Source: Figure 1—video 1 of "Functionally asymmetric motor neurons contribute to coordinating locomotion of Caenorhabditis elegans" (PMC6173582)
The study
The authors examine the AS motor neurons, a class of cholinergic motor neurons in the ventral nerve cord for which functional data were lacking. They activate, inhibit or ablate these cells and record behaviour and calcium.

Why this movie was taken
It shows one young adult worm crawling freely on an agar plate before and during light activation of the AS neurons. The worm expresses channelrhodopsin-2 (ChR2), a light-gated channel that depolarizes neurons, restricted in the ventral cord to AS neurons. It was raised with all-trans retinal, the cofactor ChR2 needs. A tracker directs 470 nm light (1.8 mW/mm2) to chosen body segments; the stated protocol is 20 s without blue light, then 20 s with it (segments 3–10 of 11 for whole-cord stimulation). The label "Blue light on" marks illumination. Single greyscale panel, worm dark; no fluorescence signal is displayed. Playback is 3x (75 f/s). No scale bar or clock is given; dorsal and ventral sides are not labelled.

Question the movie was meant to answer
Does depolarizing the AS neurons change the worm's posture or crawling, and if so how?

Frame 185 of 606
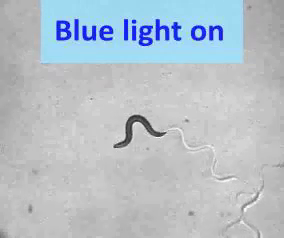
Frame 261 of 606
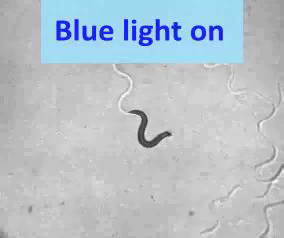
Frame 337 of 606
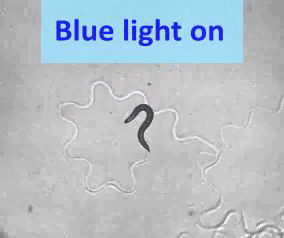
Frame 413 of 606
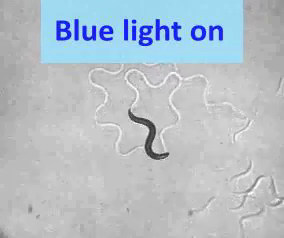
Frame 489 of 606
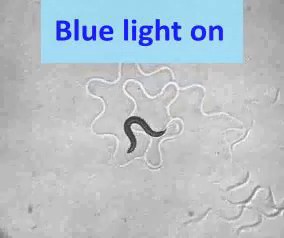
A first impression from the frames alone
One-sided bending deepens while light stays constant, so each loop is tighter and needs fewer waves than the last. Seen: the worm draws a wide first loop (about frames 173-337), a smaller nested loop (about 337-466), a third compact one (about 466-565), then curls into an almost closed ring at 605. By eye the inward lobes per circuit fall from about six or seven to about four or five, so heading change per wave grows. Known: ChR2 current usually drops from a peak to a plateau, so a passive readout of AS current should stay flat or weaken. Inference: something downstream may accumulate, such as synaptic facilitation, a slow rise in muscle or AS calcium, fatigue of ventral drive, or proprioceptive feedback that reinforces deep bends. The inward bends change more clearly than the opposing ones, which favours added dorsal contraction over lost ventral contraction.

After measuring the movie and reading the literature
One-sided bending builds up, then levels off
In one worm under steady light that excites one class of motor neurons, bends to one side deepened over roughly the first ten seconds and then stayed about constant; group averages plotted in the original paper already show bending climbing slowly during the light.

The tests that would settle cause, a retinal-free worm and side-resolved bends in many worms, cannot be run with these movies. Everything below about the ramp comes from one worm and 17 waves.

AS motor neurons excite dorsal muscle and, through VD neurons, inhibit ventral muscle. The first reader proposed that their constant activation makes the worm bend ever more to one side, loop after loop. I traced the midline in 302 of 303 kept frames and found no splices or repeats.

The core is there. In light the worm makes 3.1 turns in one direction. Deep inward bends (at least 8.9 rad per body length) occur in 1 of the first 9 waves and 7 of the last 8. Outward bends show no trend (p=0.25), and turn per wave grows from 25 to 86 degrees. All five body regions show the inward rise. This favours added inward contraction over lost opposing contraction, as the reader guessed.

The stronger claim fails. Full turns end at 9.28, 14.24 and 19.20 s of light, so the second and third loops take identical time, and nothing trends after 9 s. The ramp is also imperfect: after 3 s the turn per wave is no longer significant (p=0.11), two late waves barely turn, a step fits nearly as well, and early-light bends are no deeper than those in the short pre-light baseline. The final ring is a head curl during a pause, with an earlier equivalent near frame 465.

Other movies cannot test a ramp. Chrimson bias is weak in the first 2 s, strong by 2-4 s, then does not keep rising, in a worm already turning that way. Posterior ACR1 shows no sustained bias.

The paper's figures matter most. Mean absolute bending under AS::ChR2 climbs in 42 adults and late in 18 larvae whose retinal-free controls stay flat. Adult retinal-free controls drift up about 2 degrees. The slow rise is therefore already plotted, although the text I read discusses only circling and averaged bias. Group speed and length recover, and muscle calcium in immobilised worms falls within about 3 s. Yet Chrimson, the stronger tool, peaks and decays, which disfavours a general accumulating mechanism.

I favour a saturating build-up at moderate drive, perhaps partly because early slowing masks a steady bias. Mechanism is untested. The decisive step is to split the existing 42 ATR+ and 26 ATR- tracks into dorsal and ventral peaks per wave over light time.

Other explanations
1. Early masking: initial shortening and slowing in the group recover over 5-10 s and could hide a steady bias (0.3). Against: this worm shows no shortening (74.5 px before, 74.6 in the first 2 s).
2. Abrupt change near 9 s, for example on re-meeting its own track (0.25): a step fits nearly as well. Against: turn per wave already higher at 3-8 s.
3. Non-retinal drift or blue-light response (0.25 as main cause): adult ATR- rises about 2 deg. Against: L4 ATR- is flat, and drift need not be one-sided. Strain list has AS::ChR2 lines in lite-1 and wild-type backgrounds; I could not assign this worm.
4. Accumulating facilitation, calcium or proprioceptive gain (0.2): fits ChR2 curves; Chrimson decay argues against a general form. No test here.
5. Chance variation in one worm (0.2): 17 correlated waves.
6. Weakening ventral bends (0.05): outward peaks flat.
7. Tracking or splice artefact (0.03): checks argue against.
These overlap and need not sum to 1.

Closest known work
PMC6173582 (opened; source, nearest): same cells, tool and circling, with mean absolute bending rising through light in 42 adults and late in 18 larvae. What is left as new: the wave-by-wave split (inward rises, outward flat) and the plateau after about 9 s, in one worm. 
PMC5794093 (opened, passages): ChR2(H134R) in C. elegans described as having reduced desensitization, which weakens the premise of strongly falling drive; measures body length. 
PMC6145852 (opened, passages): nerve-cord oscillator model; no optogenetic build-up. 
PMC6010301 and PMC8560089 (not opened, abstracts only): proprioceptive head steering, and phase responses to muscle inhibition; different perturbations. 
My searches found no paper on progressive tightening under constant AS drive.

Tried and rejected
Tightening to the end: rejected, loops 2 and 3 take equal time and no trend after 9 s. Ring at 605 as culmination: rejected, a pause with head curl and an earlier equivalent at 461-469. Ventral weakening: no trend. Shortening in this worm: not detected. Ramp versus step: tried, not resolved. Chrimson movie as a replicate of a slow ramp: too short and too many self-touching frames; bias strong by 2-4 s.

